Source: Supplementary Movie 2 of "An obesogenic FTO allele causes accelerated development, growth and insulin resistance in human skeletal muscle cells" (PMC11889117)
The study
The authors use CRISPR prime editing to put the obesity-associated A allele of one FTO SNP (rs9939609) into human embryonic stem cells (H1, H7 and H9) that carry TT. They differentiate edited and unedited cells in parallel into skeletal muscle and other tissues and compare them.

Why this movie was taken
It is part of the functional comparison of 2D muscle cultures. This file shows myotubes carrying the edited A allele; Supplementary Movie 1 is the unedited TT counterpart. The methods describe filming such cultures after 14 days of directed differentiation on a Nikon microscope. The view is a single panel that looks like transmitted light; no marker is described, so the blue and yellow tints are not reporters. The legend gives a time of 20 s. No electrical stimulation is mentioned for the 2D cultures. The parent line, whether the clone has one or two A copies, and the scale are not stated; no clock or scale bar is seen in the first and last frames.

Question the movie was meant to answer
Do the myotubes in this culture contract during the recording, and if so, over how much of the field and in what pattern?

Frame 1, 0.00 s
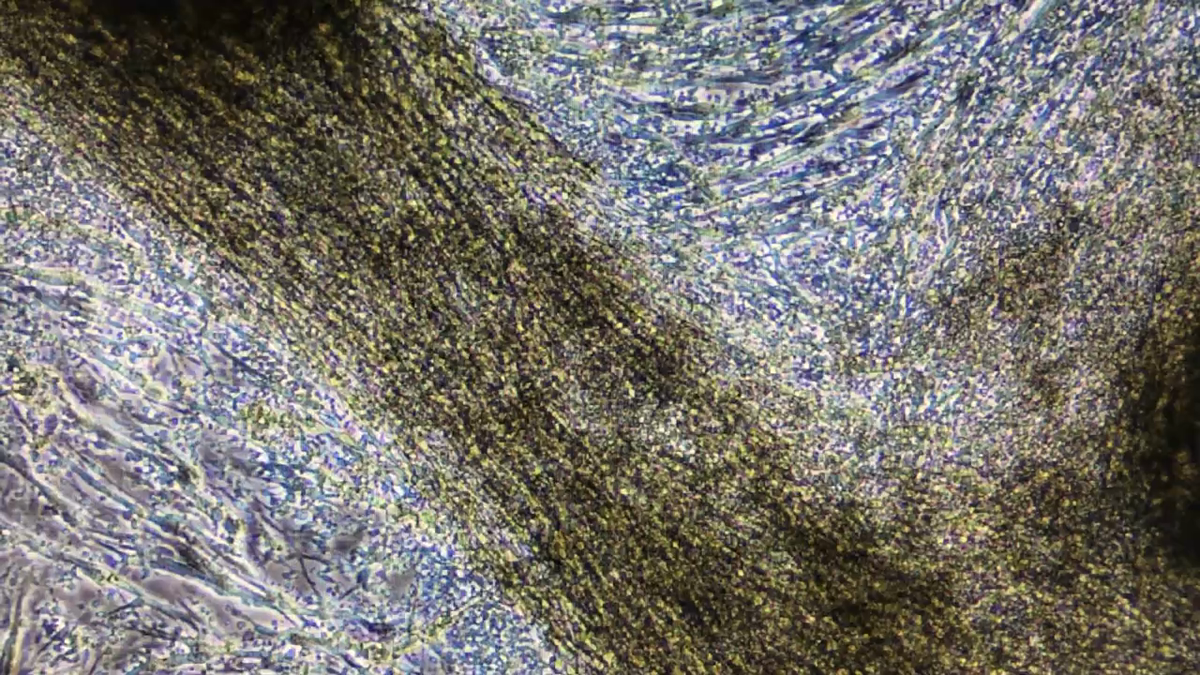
This is a two-week human muscle culture made from embryonic stem cells, in which myogenic precursors should have aligned and fused into multinucleated myotubes. The elongated cells fit that, running parallel in a thick diagonal bundle and in curved sheets beside it. The bundle is dark probably because many cell layers stack there and block or scatter the light. At the opposite flank the layer thins to flatter, more separate spread cells, some of which may not be muscle; without a marker, neither fusion nor identity can be confirmed.

In a mature myotube, membrane depolarisation acts through the voltage sensor Cav1.1 to open RyR1, calcium leaves the sarcoplasmic reticulum, and troponin lets myosin pull on actin; SERCA then pumps calcium back and the cell relaxes. Cultured myotubes can fire and twitch without nerves, and adhesions to neighbours and matrix pass the pull on.

These cells carry the A allele of rs9939609, an intronic variant of FTO, whose protein removes methyl groups from RNA. The recording tests whether they contract unprompted, and whether cells shorten singly or the bundle moves together. One still shows an architecture suited to transmitting force along the bundle, but not whether any cell is contracting or at rest. An allele effect needs the TT counterpart.

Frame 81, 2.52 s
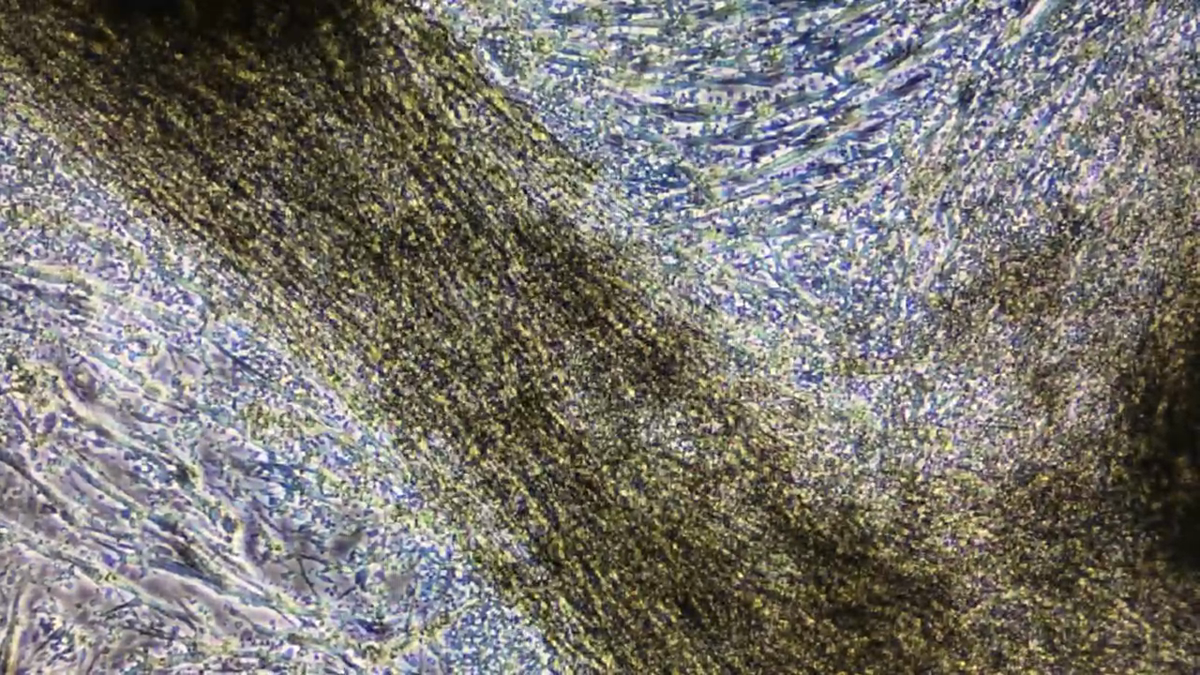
The bundle contracts once, early in this interval, and is fully relaxed again well before it ends. From about 0.25 s its myotubes slide together along their own axis toward the dark mass at the near end of the bundle, by about 5% of the bundle's width at 0.5 s. They are back at the start by 0.75 s, move about a third to a half as far the opposite way by 1.0 s, and settle by about 1.7 s. The spread cells on the flank stay in place, so the pull comes from the tissue and not from a bumped dish.

The end near the dark mass starts first and the rest follows in under 0.1 s, so many myotubes fire almost together. Myotubes close to the mass move less than those in mid-bundle, which means tissue between them shortens; because the near end moves too, much of the shortening is probably in or beyond the mass.

The return overshoots, most strongly at the far end. Soft, well-damped tissue should not spring past its resting point, so fibres toward the far end probably shorten later or stay tense longer. Calcium re-uptake by SERCA would then let both ends relax. Stem-cell-derived myotubes are known to contract spontaneously by two weeks (PMC5760720).

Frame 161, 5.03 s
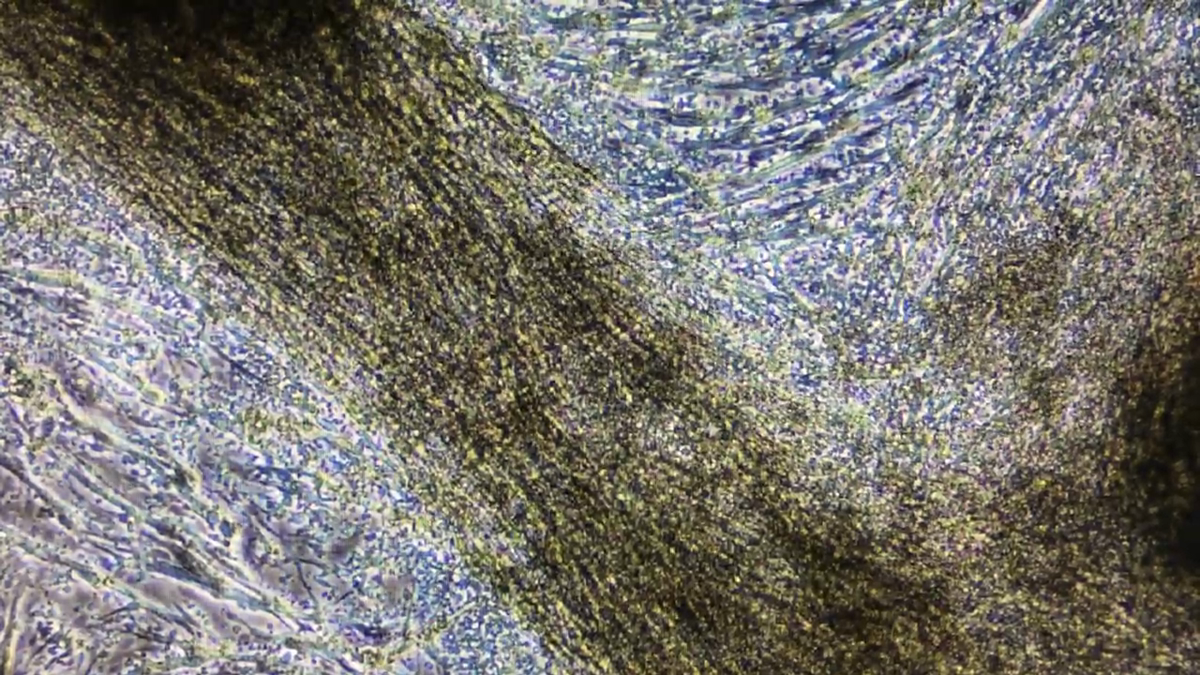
The bundle as a whole stays relaxed, but a smaller contraction appears beside it. Between about 4.0 and 4.8 s a curved strip, running from the bundle's margin through the sheet to the thicker patch beyond, slides along its length away from the bundle and then returns. Its movement is about a third of the bundle's earlier excursion and involves roughly a tenth of the field. The bundle core and the spread cells on the opposite flank hold still, so this is not a shift of the view.

The part near the thicker patch moves first, and the bundle margin follows 0.1 to 0.2 s later. The force therefore probably arises in or beyond that patch, and the margin is either dragged along or recruited in turn.

The culture thus has at least two groups of cells that can shorten separately. The bundle's stillness while its edge is tugged suggests that pulling on its margin does not by itself make it fire. Cells in the strip are probably myotubes with working calcium release and re-uptake, although neither calcium nor muscle identity is seen here.

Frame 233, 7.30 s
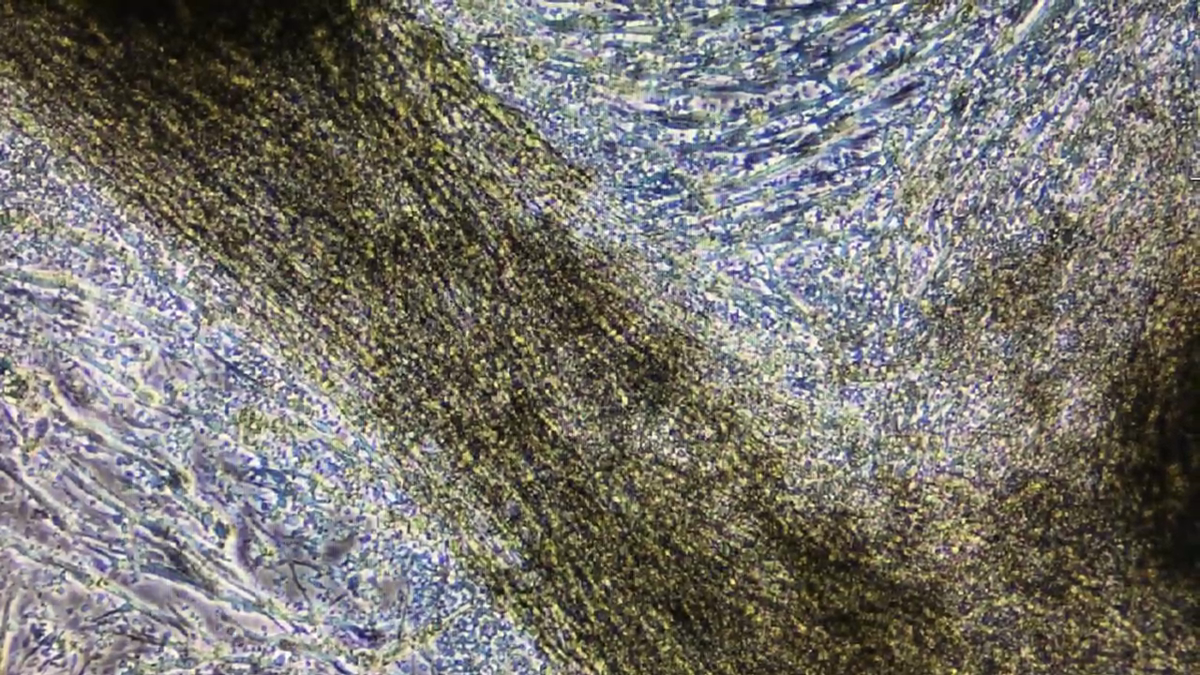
The myotubes are at rest throughout this interval. From 5.03 to 7.30 s the bundle, the curved sheet and the spread cells keep their positions relative to one another, with no pull as large as either of the earlier ones.

Near 7.0 s everything in the field moves the same small distance in the same direction. Contracting cells would move relative to cells that are not, so this is a shift of the view and not a twitch.

The bundle has now been quiet since about 1.7 s and the curved strip since about 4.8 s. Both recovered fully and hold their resting length, which fits contractions that end completely, with calcium returned to the sarcoplasmic reticulum and membrane potential back below threshold. It argues against a sustained contracture and against frequent beating. Shortening in single buried myotubes, too small to move the cells around them, could still be missed.

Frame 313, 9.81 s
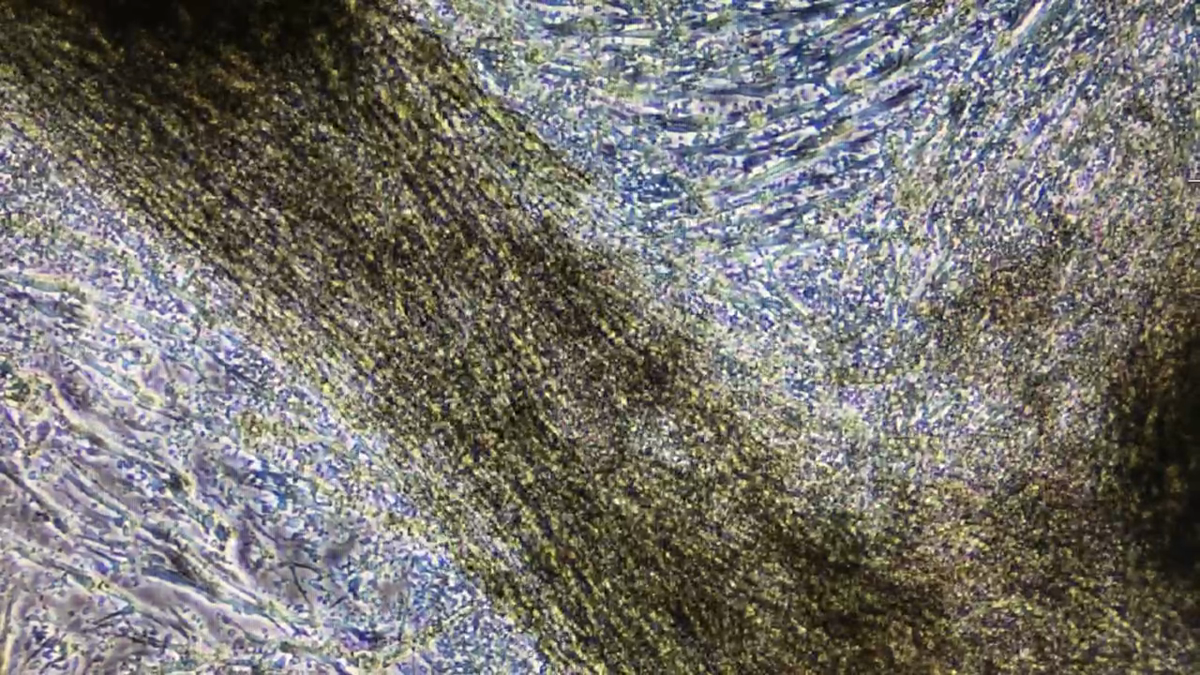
The bundle contracts a second time, in almost the same way as the first. Movement begins near 8.1 s, and by 8.36 s the myotubes have slid along their axis toward the dark mass by about 5% of the bundle's width. They pass their starting point at about 8.65 s, swing the other way by less than half that distance at 8.9 s, and come to rest by about 9.6 s. About half the field moves detectably, including neighbouring cells dragged along the bundle's border, while the spread flank cells and most of the curved sheet stay put.

The near end again leads by less than 0.1 s, and the far end again swings furthest on the return. The same start, path and size suggest one trigger zone, probably near or beyond the dark mass, activating the same group of myotubes each time. Electrical spread between cells, a shared nerve input from stray neurons or mechanical pull could synchronise them; the movie cannot say which.

The onset comes about 7.9 s after the first. The long quiet gap with an unchanged response fits excitable, well-recovered myotubes that are rarely triggered.

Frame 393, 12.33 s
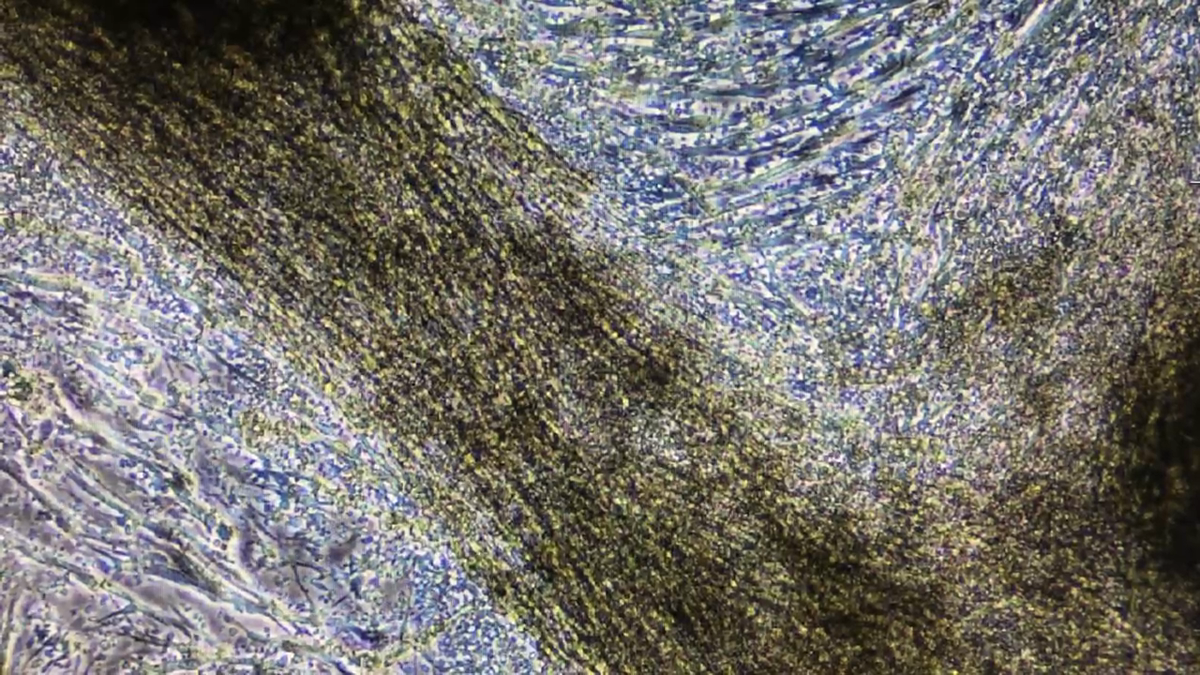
The curved strip beside the bundle contracts again early in this interval, while the bundle itself stays relaxed. From about 10.0 to 10.7 s the cells between the bundle margin and the thicker patch slide along the curve away from the bundle and then return, peaking near 10.25 s. Their movement is close in size and direction to that at 4.2 s, though the bundle's margin is tugged less. From about 10.9 s to the end, no part of the tissue moves relative to the rest.

The patch side again starts slightly before the bundle side, which strengthens the view that this second group has its own trigger. Its onset comes about 6 s after its previous one and about 1.8 s after the bundle's, and the first gap between a bundle twitch and a strip twitch was nearly 4 s. The two groups are therefore not locked together by a fixed delay.

The strip's smaller excursion could mean fewer myotubes, less force or firmer attachments. The sharpening of fine texture near 11.3 s comes with no movement and is not contraction.

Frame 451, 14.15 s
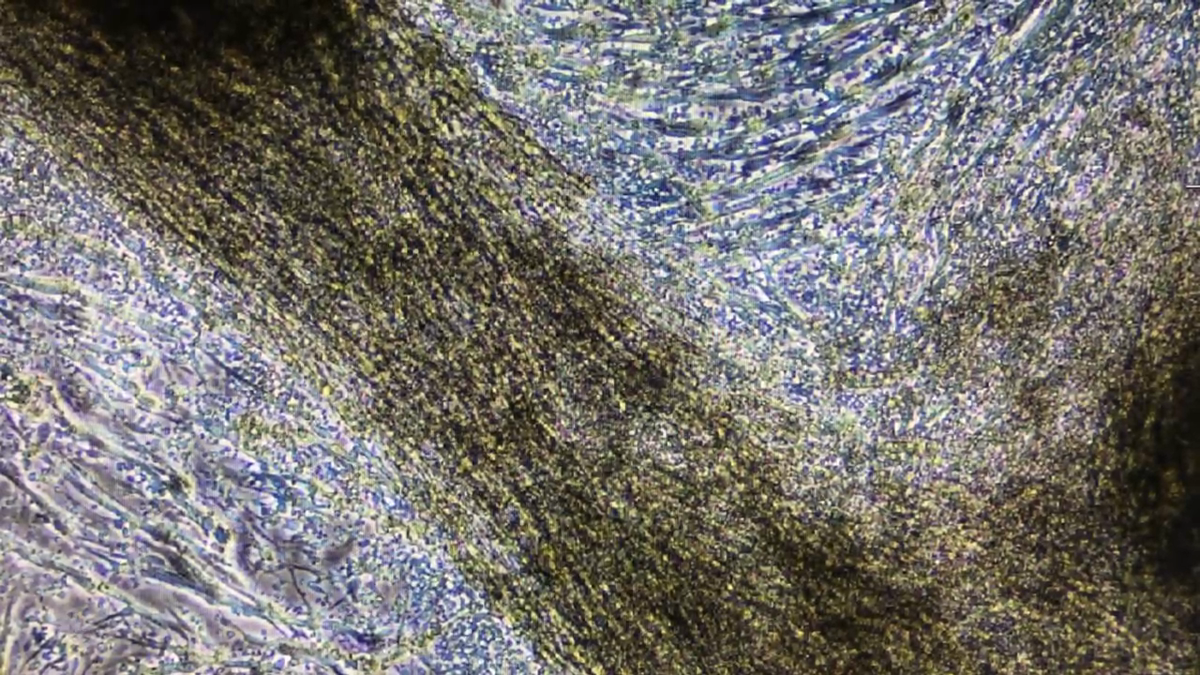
The myotubes are at rest in both the bundle and the curved strip. From 12.33 to 14.15 s neither moves relative to the still flank cells. The brief changes in fine texture near 12.92 and 14.15 s bring no sliding along the myotube axis, so they are not twitches. A slow drift of the whole view, clearest before 13.3 s, carries all the cells together and says nothing about shortening.

The bundle has been quiet since about 9.6 s and the strip since about 10.7 s. Both contracted earlier with clear displacement, so a comparable event here would have been seen. The quiet is therefore probably a real gap between firings and not a failure to detect them, although isolated small twitches inside the thick bundle cannot be excluded. The cells have shown that they can contract, so this pause reflects a lack of triggering more than missing contractile machinery.

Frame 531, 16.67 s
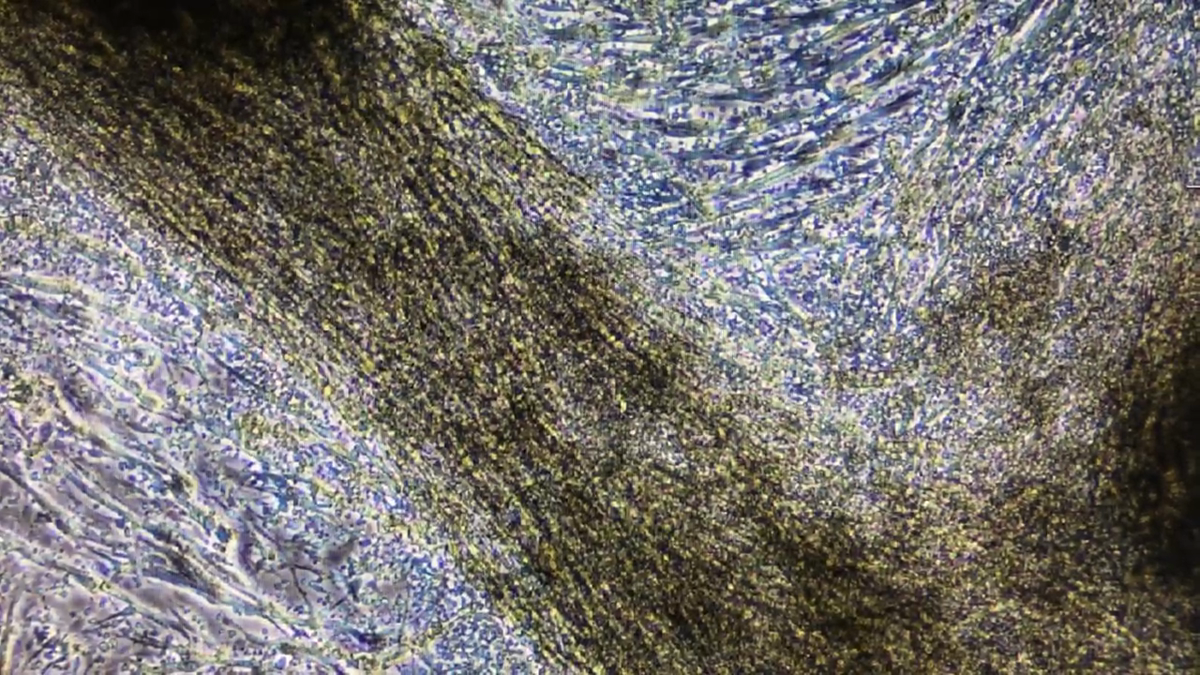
The curved strip contracts a third time, from about 14.5 to 15.4 s, and the bundle core does not join in. The cells near the thicker patch move along the curve away from the bundle first, and the bundle's margin follows by 0.1 to 0.2 s, reaching its furthest point near 14.97 s. Everything is back in place by about 15.6 s and stays there to 16.67 s. A drift of the whole view runs at the same time, but the strip still moves relative to the spread cells once that is discounted.

The strip's onset comes about 4.6 s after its last one, compared with about 6 s before that, so this group fires repeatedly but unevenly. The bundle has now stayed quiet for more than seven seconds through two strip contractions. That supports separate triggering and suggests weak electrical coupling between the two groups, since the mechanical link at the margin plainly exists.

Such spacing is compatible with spontaneous depolarisations in a few myotubes or occasional input from stray neurons; neither is seen.

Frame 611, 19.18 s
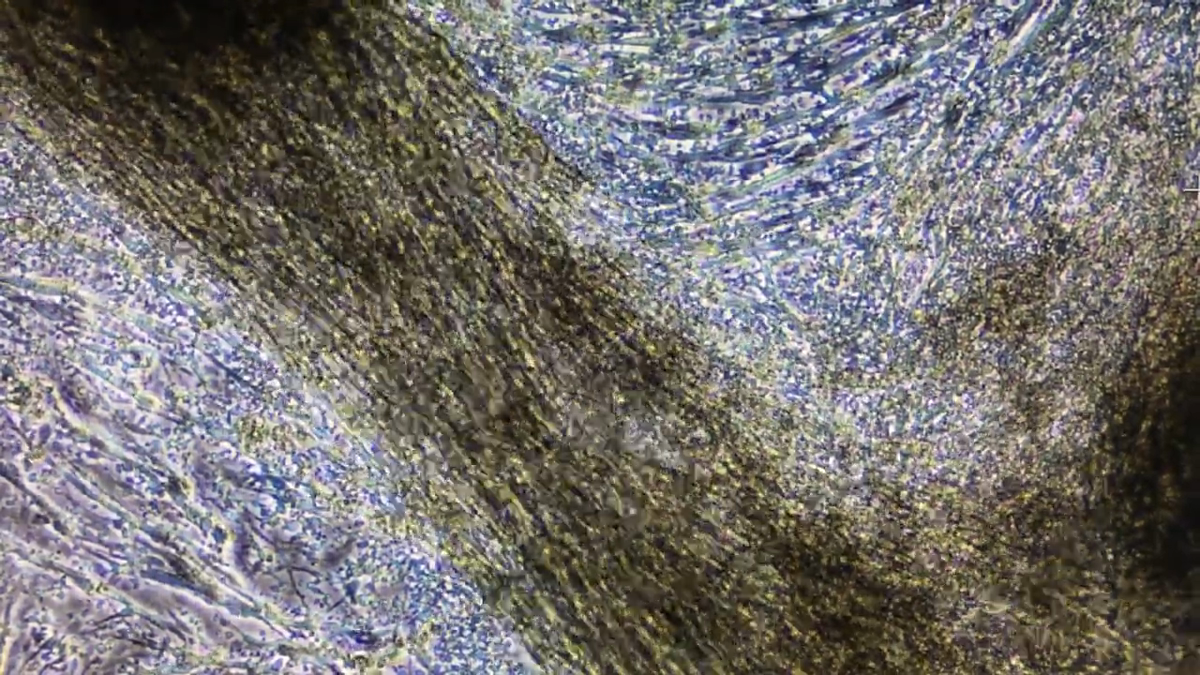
The bundle contracts a third time at the end of this interval. Its myotubes hold still from 16.67 s until about 18.7 s, then slide along their axis toward the dark mass, reaching about 5% of the bundle's width at 18.99 s. By 19.18 s they have come a little over halfway back, so relaxation is already under way in this last frame. About half the field moves at the peak, while the spread flank cells and most of the curved sheet stay in place.

The excursion matches the first two in size and direction, and the end near the mass again leads by less than 0.1 s. Such repeatability points to the same myotubes being recruited almost together from the same side, each time by calcium release through RyR1 if the usual skeletal pathway is working here.

The three bundle contractions begin about 7.9 and 10.6 s apart. Their timing is therefore infrequent and not strictly regular, unlike a steady pacemaker, although three events are few. No reduction in size is evident after three contractions, so the muscle does not visibly tire at this slow rate.

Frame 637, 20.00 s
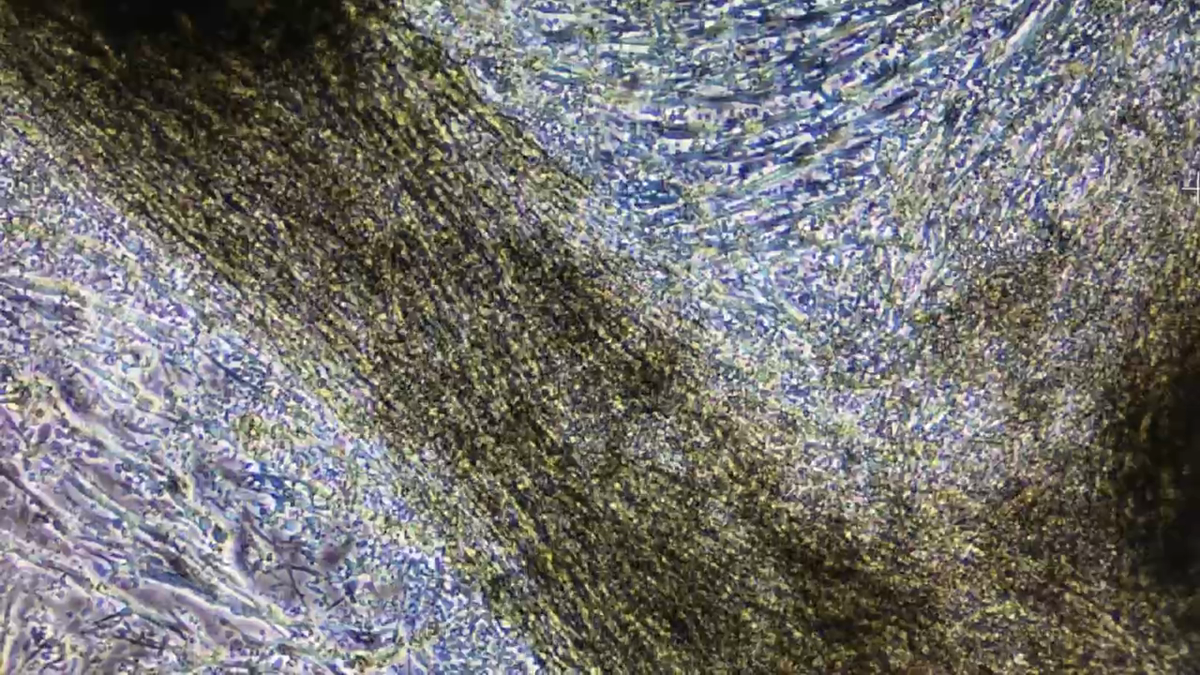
The bundle finishes relaxing from its third contraction. Its myotubes pass their starting position at about 19.3 s, swing toward the far end by a little over a third of the forward excursion at about 19.5 s, and are almost back to rest at 20.00 s. The far end again moves most in this reversed phase, and tissue near the thicker patch is drawn away from the bundle at the same time. That favours a late pull from the far side over simple recoil, although the cells producing it lie outside what can be resolved. The sharpening of texture near 19.87 s is not a second twitch; the bundle is only completing its return.

Over 20 s the bundle has contracted three times, and a curved strip beside it three times more weakly at other moments, with complete rest between. Contraction is therefore present and repeatable, synchronous within each group and not shared by the whole field. The flatter flank cells never visibly shorten. Nothing in the movie identifies the trigger, and any effect of the A allele needs many matched TT fields.

